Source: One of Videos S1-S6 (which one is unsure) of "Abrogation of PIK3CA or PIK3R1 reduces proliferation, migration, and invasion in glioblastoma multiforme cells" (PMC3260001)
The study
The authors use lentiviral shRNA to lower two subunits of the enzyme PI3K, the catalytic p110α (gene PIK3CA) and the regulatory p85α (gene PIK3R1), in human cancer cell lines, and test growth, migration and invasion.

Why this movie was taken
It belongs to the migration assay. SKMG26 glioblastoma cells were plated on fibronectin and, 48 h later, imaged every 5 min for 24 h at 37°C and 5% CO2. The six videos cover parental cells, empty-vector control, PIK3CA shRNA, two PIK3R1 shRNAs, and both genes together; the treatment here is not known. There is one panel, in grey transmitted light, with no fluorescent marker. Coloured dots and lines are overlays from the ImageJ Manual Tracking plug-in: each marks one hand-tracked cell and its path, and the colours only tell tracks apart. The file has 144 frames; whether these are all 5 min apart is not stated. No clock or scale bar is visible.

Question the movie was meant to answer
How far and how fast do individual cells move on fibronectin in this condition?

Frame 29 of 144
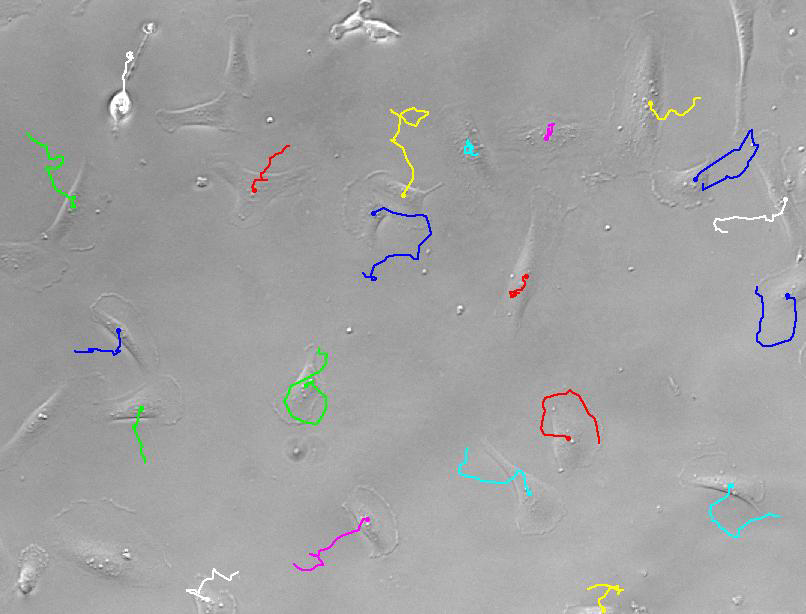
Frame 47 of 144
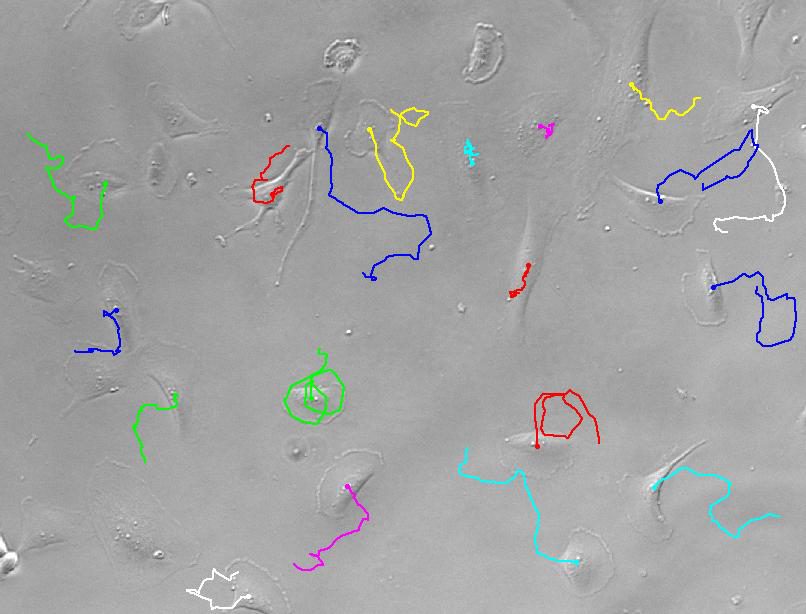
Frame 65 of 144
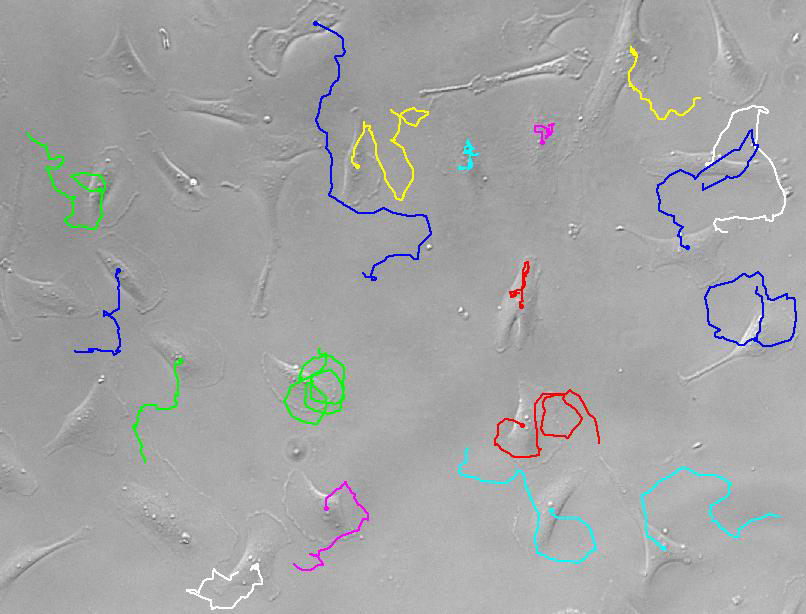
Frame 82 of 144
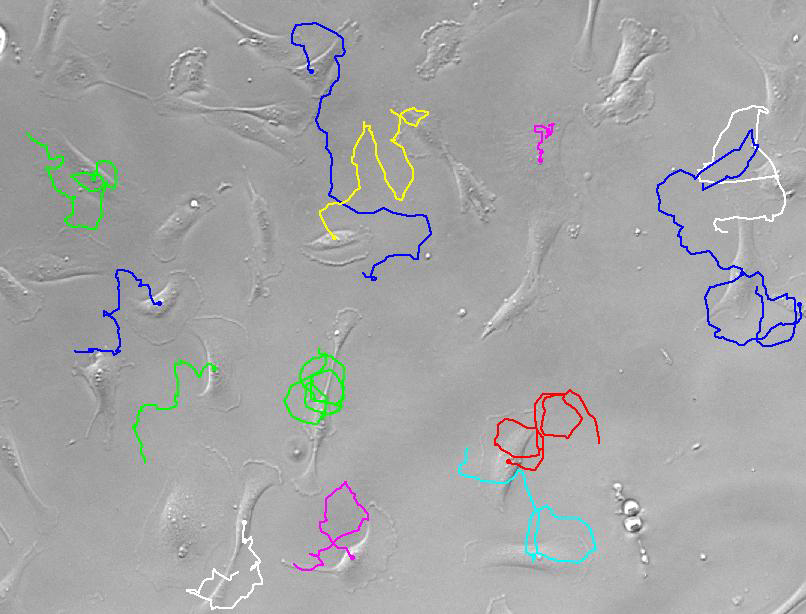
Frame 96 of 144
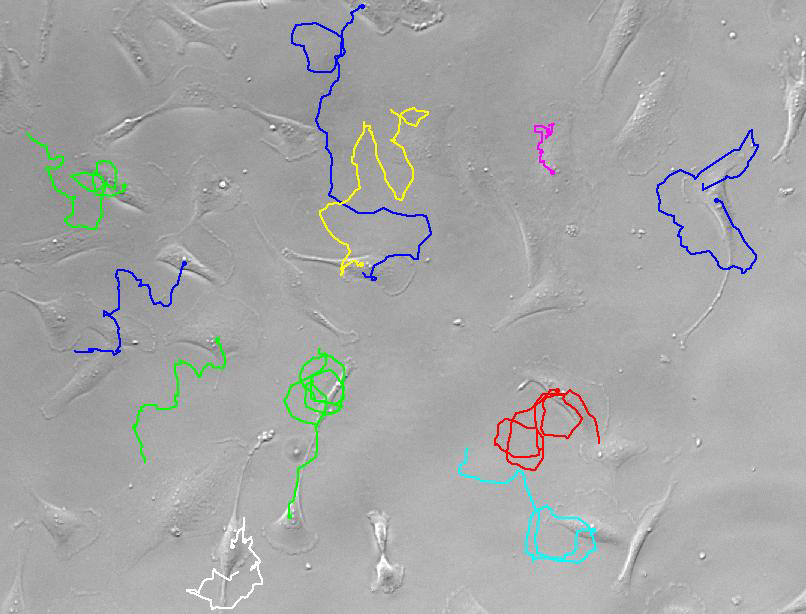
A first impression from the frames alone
A probably anucleate tail fragment crawls, then seems to join an unrelated cell, part from it and be contacted again. Seen: the long thread is separate by about frames 50-54, opens a foot and creeps on at 54-58. At 62-74 a process from the neighbour's daughter looks continuous with it, with a branched foot at 70. At 78 a small spindle is again separate from the tapering cell. By 82 the cell reaches that place with a knobbly end, and no separate piece is clear afterwards. Established: enucleated fragments can migrate. Inference: the piece stayed motile for over 20 frames and may have been handed to a cell that did not make it, by contact, adhesion, engulfment or transient fusion. Simple overlap remains possible. Movement of cytoplasm between unrelated glioma cells would be notable.

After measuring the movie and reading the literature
Shed glioma tail crawls, sticks, but stays separate
A glioblastoma cell leaves behind a piece of its tail that crawls by itself for about 50 frames, twice meets and appears to stick to a neighbouring cell without visibly merging with it, and then suddenly balls up.

The tests that would settle this, a nuclear stain and two-colour cytoplasm or membrane dyes, cannot be run on a grey transmitted-light movie. Lack of a nucleus and cytoplasmic transfer are therefore untested.

A migrating cell must pull its rear off the surface; when it fails, the tail can break. Here the blue-tracked glioblastoma cell draws out a long tail, and by frame 51 the tail is a separate strip while the cell body moves away. The strip opens a ruffled foot and creeps on. It probably has no nucleus, because the whole tracked body left.

At 60-62 a process from a newly divided neighbour reaches it. By eye, a faint bridge joins them at about 63-74. My contrast test does not prove the bridge: at 70-72 and 74 values fall into the background range, and at earlier frames some rows cross the fragment itself. The fragment keeps its own outline and foot, and parts at 75. At 77-78 a foot faces the cell, and by 79 the two touch again. After the first contact the fragment's footprint is about 36% smaller, not larger. Contraction explains this simply, but loss of cytoplasm is not excluded.

The first reader thought the piece was lost after 82. It was not. It stays a separate ruffling body at the neighbour's end until 101, then collapses within about one frame into a bright ball, still distinct at 143. Neither merging nor engulfment is seen.

Crawling after tail loss is seen in 3 of 3 pieces that I could follow. The yellow-tracked cell sheds one at 105-106, which touches the first fragment's ball, leaves, rounds up and elongates again. In s014 one crawls for some 60 frames and balls up at 92-94. So 1 of 5 other movies repeats the shedding; the others were screened sparsely. The bridge, parting and re-attachment to a cell are seen in 1 of 3 pieces and in no other movie.

The best reading is a living tail fragment that adheres to a neighbour and eventually rounds up. Why it rounds is unknown.

The parts of the source paper examined report only mean speeds and distances. The nearest paper opened describes fragments from failed rear release in infected endothelial cells; motility without a nucleus is also in print. I recall, but could not find, a 2007 report of motile glioma microplasts. I call this a new case of a known kind. What is left is one well-seen example of a shed piece attaching to another cell and keeping its identity; the transfer idea has no positive evidence.

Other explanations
1. Transient cytoplasmic fusion or transfer: about 7%. For: a process looks continuous at 63-74; smaller footprint afterwards. Against: distinct body, own ruffles, clean parting; no sign of uptake. Untestable without dyes.
2. Overlap or close passing with no attachment: about 10%. For: low contrast, weak numbers at 70-72 and 74. Against: by eye the fragment narrows into the bridge, which thins before parting; it later stays at the same cell's tip from 79 on.
3. Engulfment: under 3%. Against: outside at the process tip to 101; ball distinct at 143.
4. A small nucleated cell: under 3%. Against: arises by tail breakage, with no division.
5. Drift, splicing or overlay lines: rejected.
6. The piece is lost or handed over by 82: rejected.

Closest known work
Nearest paper opened: PMC7842960 (passages). Endothelial cells given Bartonella BepC fragment during migration through failed rear detachment; the fragments show no blebbing or lysis. Same: pieces left by a failing rear, not obviously dying. Different: bacterially induced, other cell type; no crawling or neighbour contact in the passages read. Left as new relative to it: spontaneous shedding in SKMG26, crawling for about 30-60 frames (3 pieces), and attachment to and parting from a neighbour (1 piece).
Search openings only: PMC12341899, PMC6841717, PMC7500557 (motility without a nucleus), PMC4552846 (cut anucleate fragments bleb), PMC3694118 (leukocytes take ingested particles from one another). These show the kind is known; they use enucleated or cut cells, or phagocytes.
From memory, not found in three searches, not opened: Yount et al. 2007, J Neurooncol, independent motile microplasts of glioma cells. If recalled correctly it already covers the crawling fragment. A lead, not a test.

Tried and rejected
Absorption by frame 82: rejected. Area as a sign of mixing: no gain, about 36% fall; cannot tell contraction from loss. Row contrast as proof of the bridge: failed at 70-72 and 74, contaminated by the fragment at 63-69, and insensitive even to the known tail. Area of the second and the s014 fragments: masks jumped to nearby objects in many frames, so no speed or size series is quoted. Frequency by treatment: rejected; three births in two movies, sparse screening, files unlabelled. Time in hours: not fixed; 51 frames is about 4.3 h at 5 min or 8.5 h if 144 frames span 24 h.

